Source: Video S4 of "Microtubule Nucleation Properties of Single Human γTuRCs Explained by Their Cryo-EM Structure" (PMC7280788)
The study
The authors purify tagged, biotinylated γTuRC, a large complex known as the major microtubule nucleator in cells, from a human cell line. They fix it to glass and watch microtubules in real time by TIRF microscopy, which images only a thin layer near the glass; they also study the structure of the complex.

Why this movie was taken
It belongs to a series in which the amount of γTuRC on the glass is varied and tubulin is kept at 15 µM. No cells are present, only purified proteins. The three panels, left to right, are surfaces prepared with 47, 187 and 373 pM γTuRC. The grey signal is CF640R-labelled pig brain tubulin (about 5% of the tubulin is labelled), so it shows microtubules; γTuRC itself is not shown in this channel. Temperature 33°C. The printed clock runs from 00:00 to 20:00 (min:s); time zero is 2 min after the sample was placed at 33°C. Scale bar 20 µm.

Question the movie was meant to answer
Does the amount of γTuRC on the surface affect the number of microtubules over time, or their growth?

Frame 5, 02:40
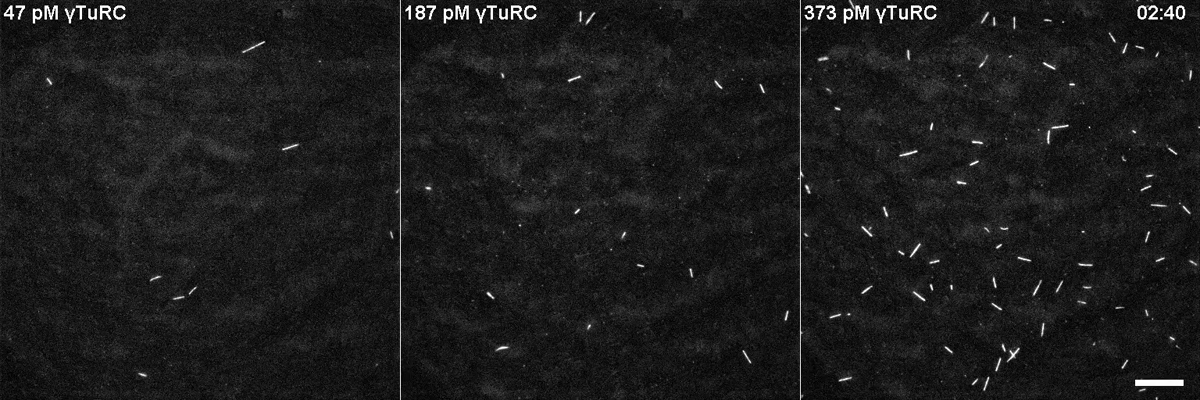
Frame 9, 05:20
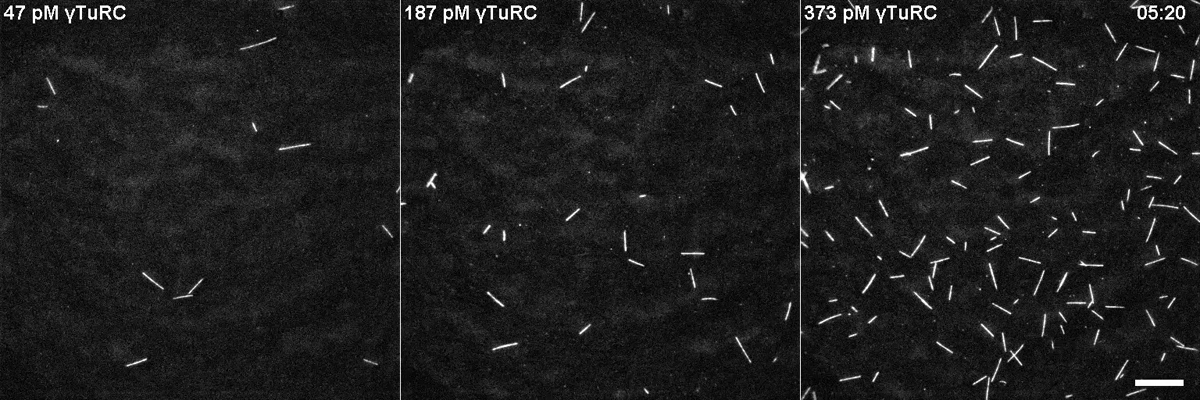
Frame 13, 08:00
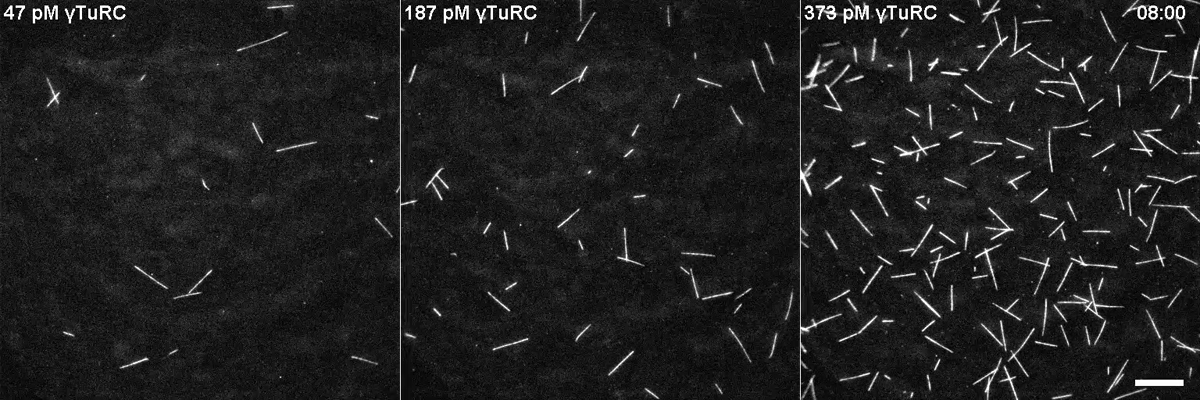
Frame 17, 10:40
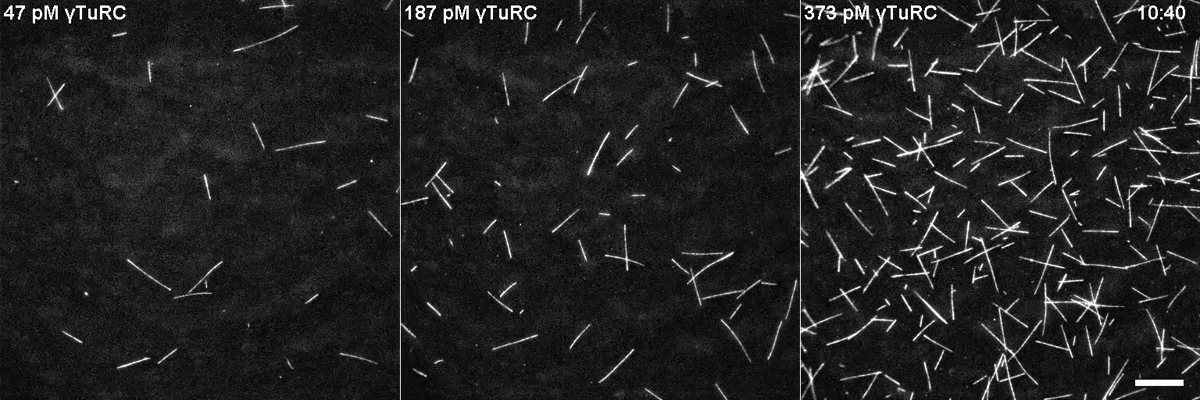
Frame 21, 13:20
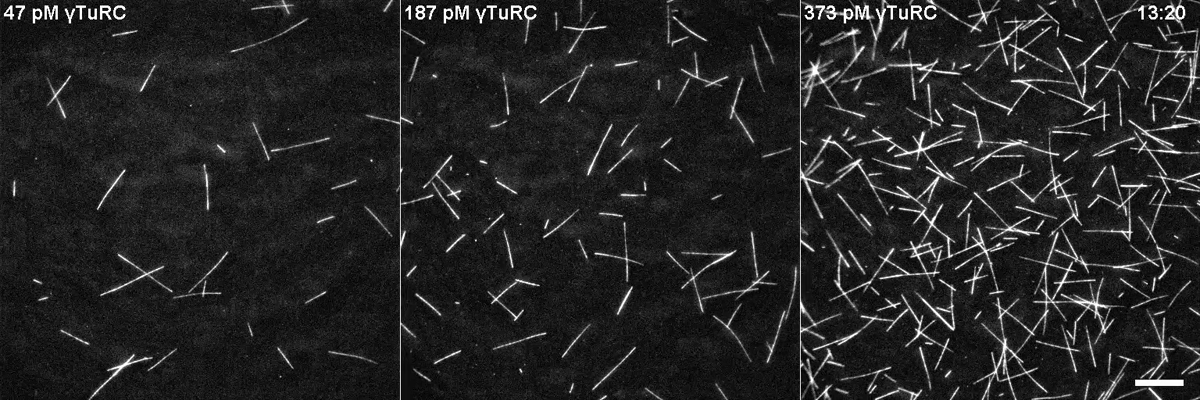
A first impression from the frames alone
A long, bright microtubule is lost within one interval, and a rod with similar tilt regrows at the same site. Seen: a rod born near 02:00 grows to about 12 µm by 07:20, brighter than its neighbours. By 08:00 it is no longer apparent at its site. Short rods are visible there by 09:20, one with nearly the same base and tilt, again forming a bright rod by 12:00. The notes report no clear catastrophe. Inference: (a) catastrophe followed by regrowth from the same γTuRC or a surviving stub, which would mean the template fires more than once; (b) the filament tipped out of the TIRF layer; (c) a bundled pair detached and a neighbouring template fired later. A retained tilt favours a residual stub or a fixed complex orientation. Confidence is low to moderate, because this is read from downsampled frames.

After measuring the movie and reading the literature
A bright double microtubule shrinks, then regrows
The bright rod is best read as two overlapping microtubules that each lose length suddenly and grow back along the same line, one clearly from a surviving piece and the other from a stump too short to identify, which is mostly ordinary microtubule behaviour and does not prove that one nucleating complex fired twice.

Purified γTuRC on glass seeds microtubules that stay fixed at one end and grow at the other. Was one bright microtubule lost and replaced from the same γTuRC? That cannot be decided here: γTuRC is not imaged and frames are 40 s apart.

The rod that fits has its base at (1057,292). It did not vanish at 08:00. It was longer but had dimmed from double to single intensity (532 to 327). The real loss came between 08:40 and 09:20, when the outer 8 µm disappeared; it was refilled by 13:20. Frames are stable to about a quarter pixel.

The kymograph shows two filaments on one line. Microtubule A starts at the base and grows outward. Microtubule B has a fixed end about 20 px out and grows back along A, making a thick-looking rod. B drops out by 08:00 and returns from the same fixed end. A then loses its outer part, keeps a visible stub and regrows: catastrophe and rescue is the best reading, breakage less likely.

B is harder. A residue about 3 px long is detected at its fixed end at 08:00 (mean excess 70, noise SD 24). It may be a stub, or 40 s of new growth. B then advances at about 39 nm/s, above the paper's mean of 26. That counts against growth from nothing, but also against plain growth from so short a stub; a longer stub settling onto the glass is possible and untested.

Other rods favour stubs. In the two movies, 6 of 6 clear loss-and-regrowth cases, including A, regrow from a visible piece: three at 373 pM and three at 12.5 µM tubulin. None regrows from a bare base. Three further inspected losses show no regrowth, two are unclear, two were bending, and 14 flags were not inspected. Four selected microtubules in mmc2 and mmc4 show no large loss. These counts are not rates, because the detector misses overlaps.

A rod lying across the site at 09:20 grows at both ends and probably landed from solution, as in Figure S2B; a broken piece of A is not excluded.

The source paper does not discuss the event, but Figure 2E plots the same kind of shrinkage and regrowth. Repeated nucleation from one labelled complex was reported in PMC10940162. So the reader saw a real event, mistimed; stub regrowth is clear for A, and template re-firing is unproven for B. The original 5 s frames could settle it.

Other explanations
1. The same γTuRC fires again after B shrinks fully. For: at most about 3 px in frame 13, which equals about 40 s of new growth (2.5 px); fixed end returns within about 1 px (0.4 µm). Against: too fast from zero; 0 of 6 clear cases do this. About 15%.
2. B only tilted out of the TIRF layer. For: B began as a dot then a sudden rod, like the 'falling' microtubules of Figure S2B; fast return. Against: it returns much shorter, with a tip advancing over five frames. As sole cause about 10%; tilt plus shrinkage is also possible.
3. B detached or was replaced by a landed or neighbouring microtubule. At about 14 new microtubules/min per 164 x 164 µm field (Figure 3B), chance within 0.4 µm in 80 s is about 4e-4. Neighbour under 2%; landing or detachment perhaps 10%, untested.
4. A broke and its outer piece is the horizontal rod (19 px against about 18 lost, same interval, both ends growing). Against: solution microtubules that land look the same (Figure S2B iii-iv). About 12%; not tested.
5. Drift, bleaching or splice artefact: excluded. Older lattice does dim over time, but too slowly to give the one-frame drops.

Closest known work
Nearest: PMC10940162 (opened at passages). Reports re-nucleation from the same labelled γ-TuC after depolymerisation, counted, increased by CDK5RAP2 and chTOG, with video. Same: regrowth from one fixed site. Differs: labelled complex, 5 s frames, 17.5 µM tubulin. Left as new: nothing established; only the overlapping antiparallel pair as a worked example.
PMC7280788 (source, opened): Figure 2E sawtooth kymographs, same kind of event as A.
PMC7338055 (opened at passages): Xenopus γ-TuRC; few catastrophes observed; no repeat firing in passages read.
PMC9930161 (opened at passages): γ-TuRC stays on nucleated microtubules for tens of minutes.
PMC10450741 (opened at passages): γTuRC caps minus ends; catastrophe rates from seeds at 12.5 µM tubulin.

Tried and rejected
Seven other right-of-centre rods: kymographs show no comparable loss of an outer segment. Drift and frame repeats: none. Horizontal rod as detached B: B was about 21 px in frame 12; the rod grows about 3 px/frame and would have been about 9-10 px; poor match. First stub argument for B from speed alone: weakened, since the stub test allows only about 3 px and leaves regrowth too fast in either reading. First kymograph of the frame-18 event missed the rod; redone in a check, it shows shrinkage to a stub and regrowth. Automatic trace of A's tip failed in frames 15-17; raw profiles used instead, so A's tip there is hidden under B and inferred. The loss detector misses losses hidden by overlap (it missed B) and flags bending and crowding, so the counts are not rates.

